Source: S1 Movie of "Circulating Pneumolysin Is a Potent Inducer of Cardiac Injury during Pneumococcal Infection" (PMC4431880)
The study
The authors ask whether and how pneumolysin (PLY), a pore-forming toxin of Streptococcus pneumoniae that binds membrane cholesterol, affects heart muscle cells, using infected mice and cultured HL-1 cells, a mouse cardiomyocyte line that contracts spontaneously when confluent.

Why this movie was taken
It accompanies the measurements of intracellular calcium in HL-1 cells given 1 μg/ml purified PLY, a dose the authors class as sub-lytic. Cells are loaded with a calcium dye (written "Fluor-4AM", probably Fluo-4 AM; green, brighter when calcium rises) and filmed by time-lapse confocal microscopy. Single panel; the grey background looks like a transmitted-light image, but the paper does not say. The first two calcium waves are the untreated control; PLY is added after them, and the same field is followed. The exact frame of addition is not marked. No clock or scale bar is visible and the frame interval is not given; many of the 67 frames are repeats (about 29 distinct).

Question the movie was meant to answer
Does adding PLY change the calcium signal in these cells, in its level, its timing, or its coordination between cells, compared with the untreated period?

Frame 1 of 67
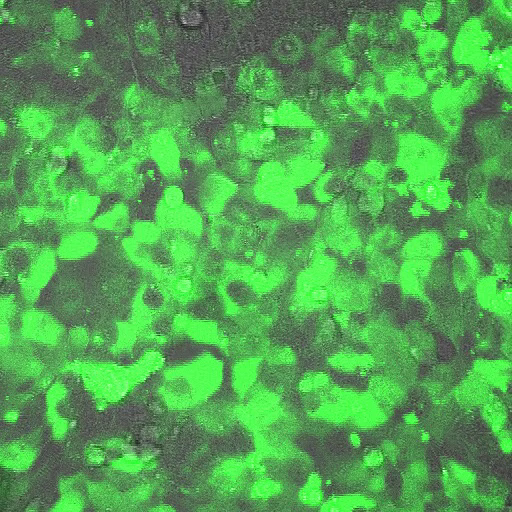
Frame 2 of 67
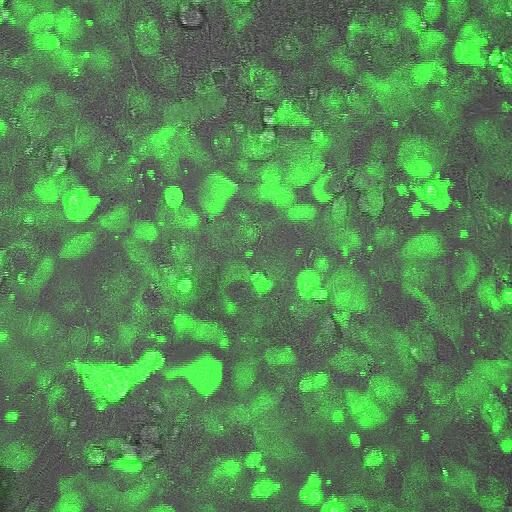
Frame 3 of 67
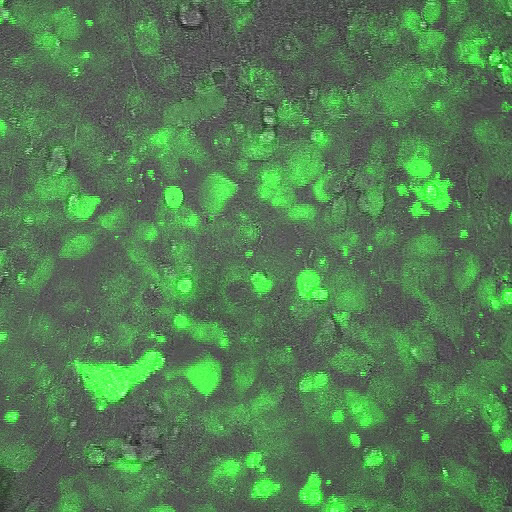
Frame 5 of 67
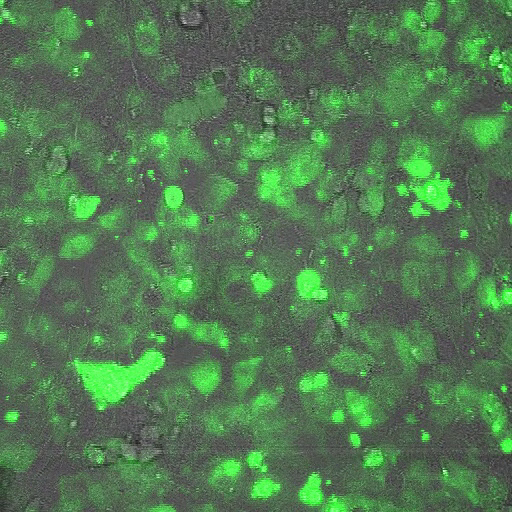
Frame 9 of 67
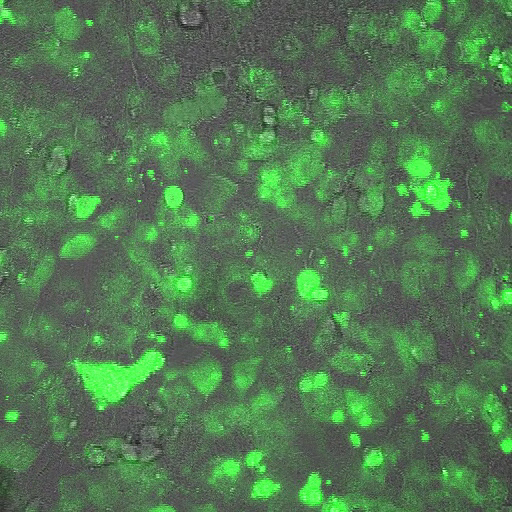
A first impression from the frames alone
The sheet's pacemaker speeds up step by step and then plateaus, while waves stay coordinated. Frames 12, 20 and 26 show onsets, with frame 1 already inside a wave, so spacing is at least 11, then 8, then 6 frames. My whole-movie summary extends this to about 4 frames, then a plateau; frames after 29 are not on these sheets, so that part is carried over. A graded climb to a stable rate, with recruitment kept at about 85-89% of responsive area, looks like a shift of pacemaker rate rather than calcium overload or uncoupling. Inference: a few cation pores could depolarise pacemaker cells, and the plateau could reflect a limit on pore number, repair or refractoriness. PLY addition is unmarked and there is only one control interval, so drift, warming or fluid addition remain possible.

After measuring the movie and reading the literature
Heart-cell calcium waves quicken threefold, then hold steady
In one movie of one sheet of heart-muscle cells, calcium waves come closer together beat by beat until they are about three times as frequent and then hold that pace, each still crossing most of the sheet along the same path, but with only one untreated interval and no control movie the film cannot show that the toxin is the cause.

The cause is untested: one movie, one untreated interval, no vehicle or inactive-toxin control, no marked addition. What follows describes one HL-1 sheet.

Thirteen calcium waves and the start of a fourteenth cross the field. Using the fraction of sheet lit in each first frame as a vernier, the twelve intervals are 11.7, 7.9, 6.0, 5.1, 4.6, then seven between 3.65 and 4.2 frames. Rate thus rises about threefold and plateaus. The first reader carried the later part over from a summary; the pixels confirm it. No frame is an exact repeat.

The transient serves as a clock: brightness after first light follows phase smoothly in 12 of 12 waves. Spacing near waves is therefore even, and stroboscopic aliasing fails because decay does not compress threefold. Dropped frames during early pauses would be invisible, but would only enlarge the acceleration.

Waves follow the same route. In 11 of 11 ordered pairs, 97-100% of the less advanced lit area lies within the more advanced one, against 9-34% by chance for the small areas. Recruitment is 0.81-0.85 after the control wave's 0.84, and resting signal rises at most about 1% of amplitude.

Some measurements cut the other way. At matched phase, wave 5 decays further than wave 2 (18% dimmer one frame on), so modest speeding of decay, as warming or rate itself could give, is not excluded. One cell at the right edge fires off-beat throughout, including the control; a second cell (frames 65-66) and a small patch (frame 28) do so only later. Saturation clips tall peaks.

The source legend already states higher frequency, with higher intensity and lost synchronisation. Frequency is confirmed; the others are not borne out for the sheet, though local irregularity has slight support. Single-cell frames such as 43 are early snapshots of normal waves. Elsewhere the paper shows a diastolic rise within a minute and slowing by 10-30 min; this clip shows neither. Figs 3-7, 10 and S4 contain no plot of these waves.

The nearest other result is a group B streptococcal pore-former that raises calcium transient rate in cardiomyocytes with a toxin-null control (PMC2409074). What remains new is the beat-by-beat course, the plateau and the kept path. Pores depolarising pacemaker cells is plausible, but neither the pacemaker, which may lie outside the field, nor voltage was seen, and the plateau is unexplained.

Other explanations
1. Fluid addition, mixing, medium change, recovery after handling or drift: about 0.45, including warming (about 0.15). For: no vehicle control; smooth climb from the first comparison; 18% dimmer decay frame from wave 2 to wave 5 fits mild warming or adrenergic speeding, though rate-dependent shortening would do the same. Against, weak: other matched pairs show little change; no clear transmitted-light mark (shift at most 0.12 px, mean change 0.3 grey levels); one off-beat cell did not speed up before frame 60 (n=1).

2. Uneven frames or splicing: below 0.05. Against: decay clock, 12 of 12 waves. Untested in early pauses.

3. Stroboscopic aliasing of the 4-5 Hz beating the paper reports: below 0.05. Under aliasing, decay counted in frames would compress about threefold with the interval; at most an 18% change is seen.

4. Calcium overload within the clip: about 0.05. Resting rise at most about 1% of amplitude; limited by clipping and a non-ratiometric dye.

5. Loss of synchrony, as the legend says: sheet-wide, about 0.07, against 11 of 11 nested pairs; local, about 0.4, since 1 cell is off-beat throughout and 1 cell plus 1 patch appear only later, among 14 quiet control and 25 later quiet frames. Partial frames such as 43 are early snapshots of ordinary waves.

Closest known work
PMC4431880 (source; passages and seven figures opened): same movie; legend already reports higher wave frequency. Left as new: graded interval series, plateau, kept wave path, near-flat resting signal; the last two disagree with the legend's sheet-level wording.

PMC2409074 (passages opened), nearest other paper: group B streptococcal beta-haemolysin/cytolysin markedly raises calcium transient rate in neonatal rat cardiomyocytes by 8 min, not with toxin-null extract or buffer; shortens transients; baseline rises later. Same: pore-former, early rate rise before overload. Differs: other toxin and cells, sampling every 2 min, no sheet-level waves or plateau; HL-1 contraction rate falls.

PMC5979279 (passages opened): review; calcium influx, depolarisation and contractile dysfunction; no wave acceleration in passages read.

PMC4169480 (listed in search, not opened): cardiac microlesions and abnormal electrophysiology in mice.

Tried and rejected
Repeated frames: none. Uneven spacing near waves and aliasing: rejected. Wave breakup or rerouting: rejected for the sheet, 11 of 11 pairs. Rising resting signal: at most about 1% of amplitude. Progressive dropout: misses 3.9-5.3% in control, 3.6-7.2% later, no trend. Separate early and late exponential decay fits: late fit unconstrained, not used. Perfect constancy of the transient: not upheld, wave 5 is dimmer than wave 2 at matched phase. The +2-frame ratio for waves 1 and 7 (2.9) is discarded because frame 43 already contains the next wave; the +2 ratio for waves 11-12 (0.66) is on a near-zero signal. Frame of PLY addition: not found. My earlier statement that decay gives firm evidence against warming is withdrawn.

